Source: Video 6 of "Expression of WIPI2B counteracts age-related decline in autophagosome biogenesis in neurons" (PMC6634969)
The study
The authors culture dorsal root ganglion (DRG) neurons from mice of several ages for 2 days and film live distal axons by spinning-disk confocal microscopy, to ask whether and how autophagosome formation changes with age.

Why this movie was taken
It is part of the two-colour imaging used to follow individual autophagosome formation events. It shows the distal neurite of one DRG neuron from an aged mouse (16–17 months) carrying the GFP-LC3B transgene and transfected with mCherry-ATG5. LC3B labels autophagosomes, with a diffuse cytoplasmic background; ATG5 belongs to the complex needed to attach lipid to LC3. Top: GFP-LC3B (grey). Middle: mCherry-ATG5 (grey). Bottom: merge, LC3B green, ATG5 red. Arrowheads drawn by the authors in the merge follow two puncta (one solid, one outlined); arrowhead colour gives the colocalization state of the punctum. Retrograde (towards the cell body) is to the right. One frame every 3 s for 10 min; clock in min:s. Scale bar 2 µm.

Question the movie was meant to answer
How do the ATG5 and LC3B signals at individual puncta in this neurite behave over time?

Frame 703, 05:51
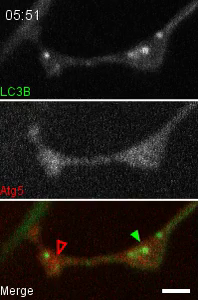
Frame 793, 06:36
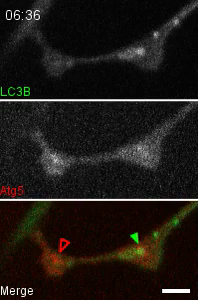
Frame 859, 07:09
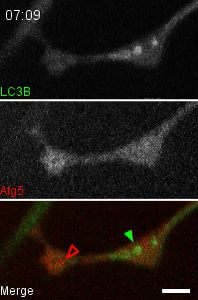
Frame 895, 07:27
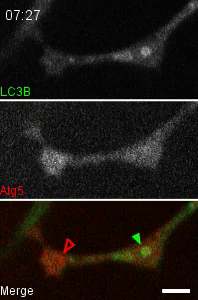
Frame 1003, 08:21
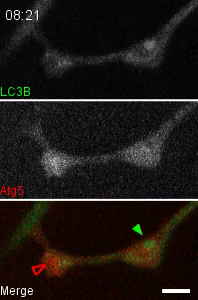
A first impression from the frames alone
LC3B vesicle keeps widening into a ring for about two minutes after losing ATG5. Frames: ATG5 on this structure falls to the surrounding level from about 05:30, apart from brief specks. Its LC3B then widens from about 0.4 µm to 0.65-0.7 µm and resolves as a ring around 07:27. Total LC3B does not obviously rise, and other LC3B puncta keep their size. Established: ATG5 is usually taken to leave around membrane closure, so growth should be largely over by then. Inference: membrane is added without detectable ATG5 (lipid transfer or residual complex), the vesicle swells by fusing with LC3-negative endosomes, or a flattened membrane rounds up. If typical, ATG5 loss would be a poor marker of completion in these neurons. A turn from edge-on to face-on, or overlap with the neighbouring patch, could mimic part of the growth.

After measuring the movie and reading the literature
Autophagosome widens while its ATG5 fades, then pauses
In one forming autophagosome of an aged mouse neuron, the apparent width rises from about 0.4 to 0.66 µm mostly while a weak ATG5 signal is still measurable, so the claimed two minutes of ATG5-free growth is not shown, although a later, less certain widening and a second movie leave some growth after ATG5 loss possible.

What cannot be tested comes first: there is no z-stack, closure reporter or lipid marker, so the cause of the widening and the moment of closure are unknown. The main result is one event.

That event is a real LC3B spot becoming a ring. I followed it at every 3-s step to 7:33. Its apparent width was 0.42 µm at 5:18, 0.53 at 5:42, 0.62 at 6:30 and 0.66 at 7:06, and a dark centre is clear at 7:30 and 8:06. I measured the side away from the neighbouring LC3 patch. Two of two other LC3 puncta kept their width while measured, so focus loss is not the cause of this rise.

The first reader's premise, that ATG5 had gone by 5:30, fails. Its excess falls to about 35 near 5:10 and then holds near 17 from 5:30 to 6:33; none of 30 control positions moving with the vesicle reached this (1.8±2.5). Only from 6:36 does it match controls. Two bright LC3 puncta show no ATG5 signal, which argues against green bleed-through. About 80% of the rise to 0.66 µm is complete by 6:30, and width then stays near 0.65 µm until 8:18. The residual is weak: 9 of 17 single frames stand out, and the loss time is uncertain by about 30 s.

Several measurements oppose a simple story of growth ending with ATG5. Width rises again to about 0.8 µm after 8:30 with ATG5 at background, although the vesicle is then faint, oval on average and beside a patch. Integrated LC3 rises 29%, then falls 40% at constant width. In Video 3, widening starts with ATG5 present but seems to continue for up to a minute after it is lost. So widening starts with ATG5 in 2 of 2 events; a pause follows its loss in 1 of 2.

The best account of the main rise is ordinary expansion with gradual ATG5 departure. Rounding or tilting of a flat membrane remains possible.

The source paper prints this event, compact and yellow at 303 s, larger and green at 498 s. It reports enlargement over about three minutes, plots AV area growth, and shows a small ATG13-negative vesicle becoming a large ring (Fig 7G, J). It does not plot size against ATG5 loss in the parts I read. Fig 8D, which has ATG5 beside an expanding vesicle, was not opened. What is left as new is a single measured time course. Whether ATG5 loss marks completion is neither shown nor refuted here.

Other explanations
(1) First reader: two minutes of ATG5-free growth from 5:30 (about 8% in this event). Against: excess 16.3 and 18.3 in the two halves of 5:30-6:33, with 0 of 21 and 0 of 34 controls as high. For: residual is weak frame by frame; Video 3 and the late rise.
(2) Rounding or tilting of a flat membrane, none added (about 15%). For: modest LC3 change, single plane, later LC3 fall. Against: slow, steady two-minute course, +29% LC3. Not excluded without z-stacks.
(3) Focus or overlap with the neighbouring patch (about 5% for the main rise; about 50% for the rise after 8:30). Against for the main rise: 2 of 2 control puncta keep width, free side measured, ring stands alone after 7:20. For the late rise: faint, oval mean image, adjoining patch.
(4) Identity swap with the older LC3 ring that passes by at 3:48-4:51 and 5:27-5:45 (about 2% after 5:45; higher at the 4:42-4:51 fade). Against: bright object followed stepwise while the fainter one moves left.
(5) Swelling by endosome fusion: no marker, untested.

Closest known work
Nearest opened: PMC6634969 (source). Same: the same event, enlargement over minutes, and ring growth after ATG13/WIPI2B have left (Fig 7J). Left as new: only a measured width-against-ATG5 time course for 1 event, plus a noisy second. No other paper was opened successfully. Abstracts only: PMC6054611 (HaloTag-LC3 closure assay; concerns closure, not ATG5 timing in neurons), PMC8143212 (live ATG13 kinetics; other protein), PMC8616111 (closure review). Maday and Holzbaur 2014 is a lead from memory; the id tried was not in the open collection, so it is untested.

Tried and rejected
Free 2D Gaussian fits: background ran to zero on ring-like frames and inflated widths and volumes, so sector radial profiles were used. First radial profile had an empty central bin and one window failed; fixed in a check. Thin-neurite width as focus measure was confounded by real neurite width change (0.46-0.54 to 0.31-0.42), so other LC3 puncta served as size controls; they do not cover the period after 7:18. Bleed-through, same-position and moving-offset nulls were run for ATG5.

